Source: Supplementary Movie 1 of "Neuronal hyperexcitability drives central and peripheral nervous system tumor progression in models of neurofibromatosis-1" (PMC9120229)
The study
The authors work on neurofibromatosis-1 (NF1), an inherited tumour predisposition syndrome. They culture neurons from mice carrying different germline Nf1 mutations and from wild-type mice, and compare their electrical activity and the factors they secrete.

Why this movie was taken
It is the wild-type recording in a set comparing retinal ganglion cell (RGC) neurons of three genotypes (wild type, Nf1+/neo, Nf1+/1809). No drug treatment is listed. Primary RGC neurons from postnatal day 4-10 mouse retinae, depleted of microglia, were grown in 96-well plates for 10 days and loaded with the calcium dye Fluo-8 (shown in grey, brighter when calcium rises). Widefield imaging, x10 objective, 488 nm laser; the methods also describe LED light applied during each recording. Single panel. Images were collected at 15 Hz, with a full field of 1 x 1 mm (2048 x 2048 pixels). The file has 300 frames of 300 x 300 pixels; whether it is cropped or resized, and its playback timing, are not stated. No clock or scale bar is visible.

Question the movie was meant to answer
What calcium activity, if any, do wild-type RGC neurons show in culture, in which cells and how often?

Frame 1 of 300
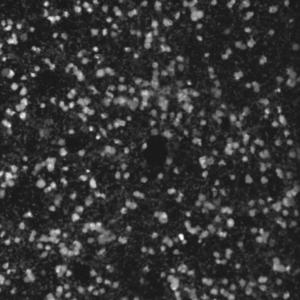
The culture is a dense layer of mouse retinal neurons, prepared as retinal ganglion cells (RGCs), the cells whose axons form the optic nerve. Hundreds of rounded cell bodies lie singly or in small clumps, with a few cell-free gaps. The faint, mottled signal between them is probably fine neurites plus out-of-focus light. Fluo-8 does not identify cell type, so some bodies could be other retinal cells that survived preparation.

In neurons generally, an action potential opens voltage-gated calcium channels, calcium enters within milliseconds, and pumps and exchangers clear it over roughly a second. A firing cell should therefore brighten abruptly and fade more slowly. Immature RGCs in the intact retina fire in waves driven by other retinal neurons; dissociation breaks that circuit, so activity here would have to come from intrinsic excitability, rebuilt synapses or the LED light. Wild-type cells carry two working copies of Nf1, whose product, neurofibromin, restrains RAS, so they set the baseline for the mutants.

At this moment most somata hold a moderate signal, and a few are much brighter. Those could be caught mid-transient, but heavier dye loading, focus or failing calcium control in a sick cell would look the same. One frame cannot show firing; only change over time will.

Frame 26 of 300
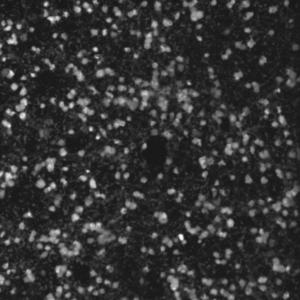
A scattered group of neurons fires together while most of the layer rests. Eleven cells, so dim at rest that the brighter somata hide them, gain Fluo-8 signal in step over roughly the first 0.4 seconds (at 15 Hz), hold it to about 1.3 seconds, and are most of the way back to rest by the end. A flat top this long suggests a train of spikes in each cell, since a single spike would give a jump followed at once by decay. The rise is already under way at the first frame, so the onset of imaging light could have triggered it as well as the network.

A few other dim cells keep their own time: two neighbours below and to the left of the central gap rise only at about 0.8 seconds. The brightest cells, including the small pair below the gap, show no transient. Dense dye loading, rounded shape or steadily raised calcium therefore explains them better than firing. The excitable neurons here seem to be those with low resting signal.

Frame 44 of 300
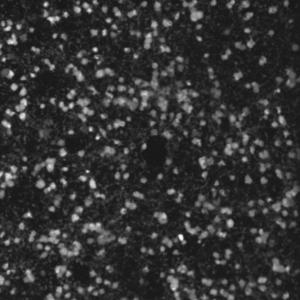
The synchronized group falls silent, and the activity passes to single neurons firing alone. The eleven cells settle to a flat baseline for this whole interval of about 1.2 seconds (at 15 Hz), so their burst was a discrete event with a pause after it. Potassium currents opened by the calcium that entered could enforce such a pause, though that is a guess.

Meanwhile one dim neuron far above the central gap brightens at about 2 seconds and is back to half its peak by the end, less than a second later. Another, below the gap and near the brightest pair, begins a slower rise at about 2.3 seconds and is still high at the last frame. Neither recruits the main group, so each probably fires from its own excitability or from inputs the group does not share.

The brightest pair and most of the bright somata stay steady, which further favours dense dye or lasting raised calcium over spike-driven transients in them.

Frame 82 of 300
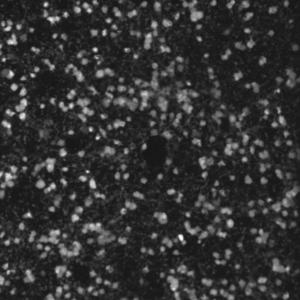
The same eleven neurons fire together a second time, about 4.2 seconds after their first rise (at 15 Hz). Their Fluo-8 signal climbs over about half a second, stays flat, and has fallen past half by the end, about 0.9 seconds wide in all. The signal increase is about 40 to 70 percent of the local resting signal in the better isolated cells.

Ten of the cells reach half their rise within about one frame of each other although some lie about 0.6 mm apart, if the file spans the full 1 mm field. A retinal wave in the intact tissue travels at about 180 µm per second (PMC9988258) and would need some three seconds to cover that distance. Spikes in axons could link the cells this quickly, as could a shared light stimulus.

The two neighbours below and to the left of the gap rise about half a second earlier, and two cells near the edge of the field, beyond the brightest pair, rise together at a similar time. The crowded bright cluster above the gap mostly does not take part, so packing does not predict who fires. Most other somata and the brightest pair stay flat.

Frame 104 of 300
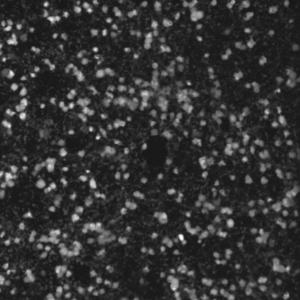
The synchronized group rests again for about 1.5 seconds (at 15 Hz), its Fluo-8 signal flat after the last of the decay, with no slow climb toward another burst. Several neurons outside it stay active. The cell far above the central gap fires at about 5.5 seconds, a faster-cycling cell still farther away fires at about 5.8 seconds, and the cell below the gap begins a new transient at about 6.5 seconds. The pauses therefore belong to each ensemble and are not a silence of the whole culture.

The resting signal of the layer changes by only about one percent, so most cells show no sign of calcium loading under the imaging light, and the brightest pair is steady.

Repeated firing needs inward current that brings the membrane back to threshold, from synapses or from the cell itself. HCN channels pass such a current, but they also make the membrane leakier. In other work, loss of neurofibromin reduces HCN function and makes neurons more excitable (PMC11875526). Working HCN channels could therefore be limiting how many of these wild-type cells join in, which this recording cannot test.

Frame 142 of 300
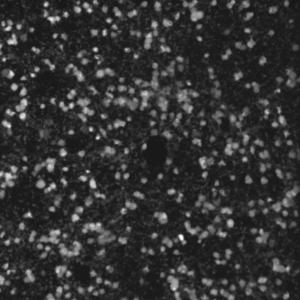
The eleven neurons fire together a third time, about 4.0 seconds after the previous rise (at 15 Hz), with the same half-second climb, a plateau of Fluo-8 signal and a fall to half by the end. Membership is unchanged, so this is a stable ensemble and not a chance overlap of independent cells.

Smaller ensembles appear too. The two neighbours below and to the left of the gap fire together at about 7.2 seconds, when the main group is silent. The two cells beyond the brightest pair fire together twice, first alone and then alongside the main group. Partners in each pair lie a little over 0.1 mm apart, close enough for direct contacts between neurites. At least three sets of neurons therefore seem to be wired, or driven, separately. A neuron at the edge of the field that had been quiet for nine seconds now switches on.

Rebuilt synapses between RGCs or with surviving amacrine cells could link each set, as could gap junctions. A single light pulse reaching every cell fits poorly with sets that fire at different times. Hundreds of brighter somata remain flat.

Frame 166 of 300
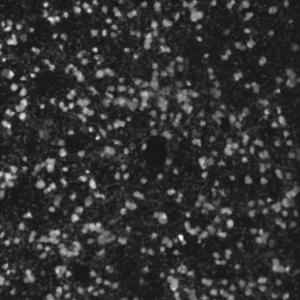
The synchronized group clears its calcium and rests for most of this interval of about 1.6 seconds (at 15 Hz). Its Fluo-8 signal falls from half to near baseline in about a second, the pace expected of pumps and exchangers after a spike train.

The cell at the edge of the field does the opposite and stays high throughout, a plateau already longer than any group burst. Prolonged firing, L-type calcium channels or release from the endoplasmic reticulum could hold calcium up like this. The cell far above the gap fires at about 9.5 seconds with smaller rises after it, and the cell below the gap begins another slow transient near the end.

The imaging light bears on the long plateau. A minority of RGCs carry melanopsin, which absorbs best near 480 nm, so the 488 nm laser could drive them, and in isolated melanopsin cells most of the light-evoked calcium rise enters through L-type channels (PMC3146487). This cell began only after nine seconds of recording, so a direct response to steady laser light is unlikely, though LED timing is unknown. The brightest pair is steady.

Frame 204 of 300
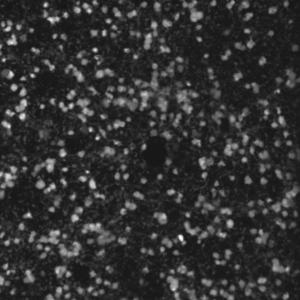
The eleven neurons fire together a fourth time, only about 3.3 seconds after the previous rise (at 15 Hz), between roughly 11.7 and 12.8 seconds at half height. The shorter gap shows that the rhythm is irregular. That fits a network that recovers by variable amounts between bursts better than a regular train of light flashes, although an irregular stimulus is not excluded.

Both smaller pairs fire close to this burst and begin about a third of a second before it. Input from them could help trigger the main group, or all could follow a common source, but the order alone does not show cause. The pair beyond the brightest cells fires again at the end, when the main group is silent, so the coupling is loose.

The edge cell ends its plateau after nearly three seconds and, after a pause of about a second, fires a shorter transient, so its calcium handling recovered and it was not dying. The brightest pair stays steady, and so do most other bright somata.

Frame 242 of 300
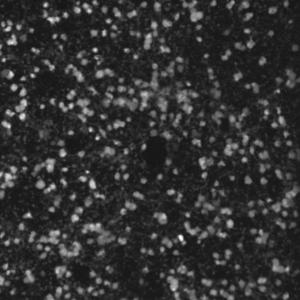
The synchronized group rests for most of this interval and begins its fifth burst in the last few frames, about 4.3 seconds after the previous rise (at 15 Hz). This is its longest pause between rises so far, following its shortest.

In the meantime the cells outside the group carry the activity. The neuron far above the central gap fires twice, one below the gap fires once, the two cells beyond the brightest pair finish a transient, and the two neighbours below and to the left of the gap start a new one about a third of a second before the main group does. One cell near the edge of the field has fired every 0.8 to 2.6 seconds since the start, several times for most bursts of the group.

Neurons with such different rates in one dish probably differ in intrinsic excitability or in their inputs. RGC subtypes or surviving amacrine cells could account for that, and Fluo-8 cannot tell them apart. Slow transients in glia are less likely for cells that rise within about one frame of one another. Most bright somata, including the brightest pair, show no transient.

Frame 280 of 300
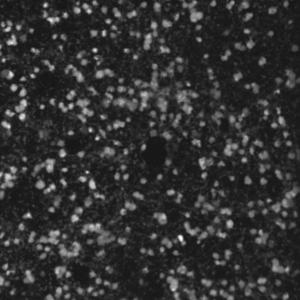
The eleven neurons complete their fifth shared burst, with the Fluo-8 plateau held to about 17 seconds (at 15 Hz) and the signal near baseline by about 18 seconds. Each burst so far reaches nearly the same height. That suggests a burst that runs to completion once started, although a ceiling on the dye would also flatten the top. Fluo-8 binds calcium with a dissociation constant near 0.4 µM, above typical resting levels of about 0.1 µM, so resting cells have room to brighten, but a strong spike train could approach saturation.

The pair beyond the brightest cells now fires almost a second after the main group began, whereas it led the previous burst. A fixed chain from that pair to the group is therefore unlikely. Several single cells also fire, including the edge cell and the one far above the gap.

In neurons generally, calcium entry during firing triggers vesicle release and switches on activity-dependent genes. Here such signals would come in pulses from a small minority of cells, though the movie does not measure secretion. The brightest pair is unchanged.

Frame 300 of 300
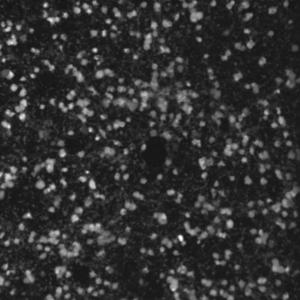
The synchronized neurons begin a sixth shared burst about 3.7 seconds after the fifth rise (at 15 Hz), and the recording ends with their Fluo-8 signal still high. The two neighbours below and to the left of the gap rise with them. The first burst was already rising at the start, so the group has fired about every 3.3 to 4.3 seconds, roughly 15 times a minute, over some 20 seconds.

At least 20 of nearly 400 visible bodies have shown transients, around one in twenty, eleven of them in one ensemble. The wild-type baseline is therefore sparse but rhythmic. The remaining cells could be healthy and silent, fire single spikes too small to detect, or be unable to fire; nothing here depolarizes them to find out.

HCN channels could influence both the rhythm and its sparseness, because they carry depolarizing current yet also damp synaptic input by making the membrane leakier. Normal HCN function with both Nf1 copies intact might keep most cells out of the bursts, a guess this recording cannot test. The brightest pair has stayed steady to the end.

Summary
Neurons report firing here through calcium: action potentials open voltage-gated channels, calcium enters, Fluo-8 brightens, and pumps and exchangers then restore the resting level. In this wild-type RGC culture a small minority of cells is rhythmically active. Eleven scattered neurons fire together six times in about 20 seconds if the file keeps the 15 Hz rate, with the first burst already rising at the start and the last unfinished at the end. Each burst climbs over about half a second, holds a plateau, lasts about 0.9 to 1.3 seconds at half height, and decays over about a second, which suggests a spike train. The group rests between bursts. About ten other cells fire at their own times, among them two pairs whose partners fire together. Most bright somata, including the brightest pair below the gap, show no transient. The active cells are mostly dim at rest and easily missed. Resting signal drifts down by about six percent overall, as bleaching or a focus shift would produce. Shared synaptic or electrical drive probably links the cells, but the movie measures neither voltage nor synapses.

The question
The movie answers this for one field. Wild-type RGC neurons do show calcium activity: at least 20 of nearly 400 visible bodies, about one in twenty. The main ensemble fires every 3.3 to 4.3 seconds, about 15 times a minute. The other cells range from three events to about a dozen. Weak events in bright somata, single spikes and cells silent for longer than 20 seconds would be missed, so one in twenty is a lower bound. The LED timing is unknown, but irregular intervals and separate ensembles fit poorly with one regular light stimulus. In the study's companion Nf1+/neo recordings, a similar group rhythm is present before TTX, which blocks sodium-channel spikes, and absent after it, so such bursts probably depend on action potentials. The untreated Nf1+/neo example has about three to five times as many active cells by the same measures. The Nf1+/1809 example has more or about the same number depending on the threshold. One movie each cannot establish a genotype effect.

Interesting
First, ten of the eleven neurons rise within about one frame of each other although some lie about 0.6 mm apart, if the file shows the full field. Retinal waves in the intact retina travel at about 180 µm per second (PMC9988258) and would take some three seconds. Fast axonal links are likely and a common stimulus possible; my confidence that this is not a slow wave is high. Blocking glutamate receptors, acetylcholine receptors and gap junctions in turn would show what joins the cells.

Second, the active cells have low resting signal while the bright somata do not take part. Bright cells may be unhealthy with raised calcium, heavily loaded, or other retinal types. My confidence in the pattern is moderate and in its cause low. A ratiometric dye, a membrane-integrity stain, RBPMS and amacrine staining, and high-potassium depolarization would separate these.

Third, two pairs and several single neurons keep their own rhythms, and one pair leads the main group in one burst and follows it in another. This suggests loosely coupled small networks. Confidence is moderate; longer recordings and stimulation of single cells would test it.

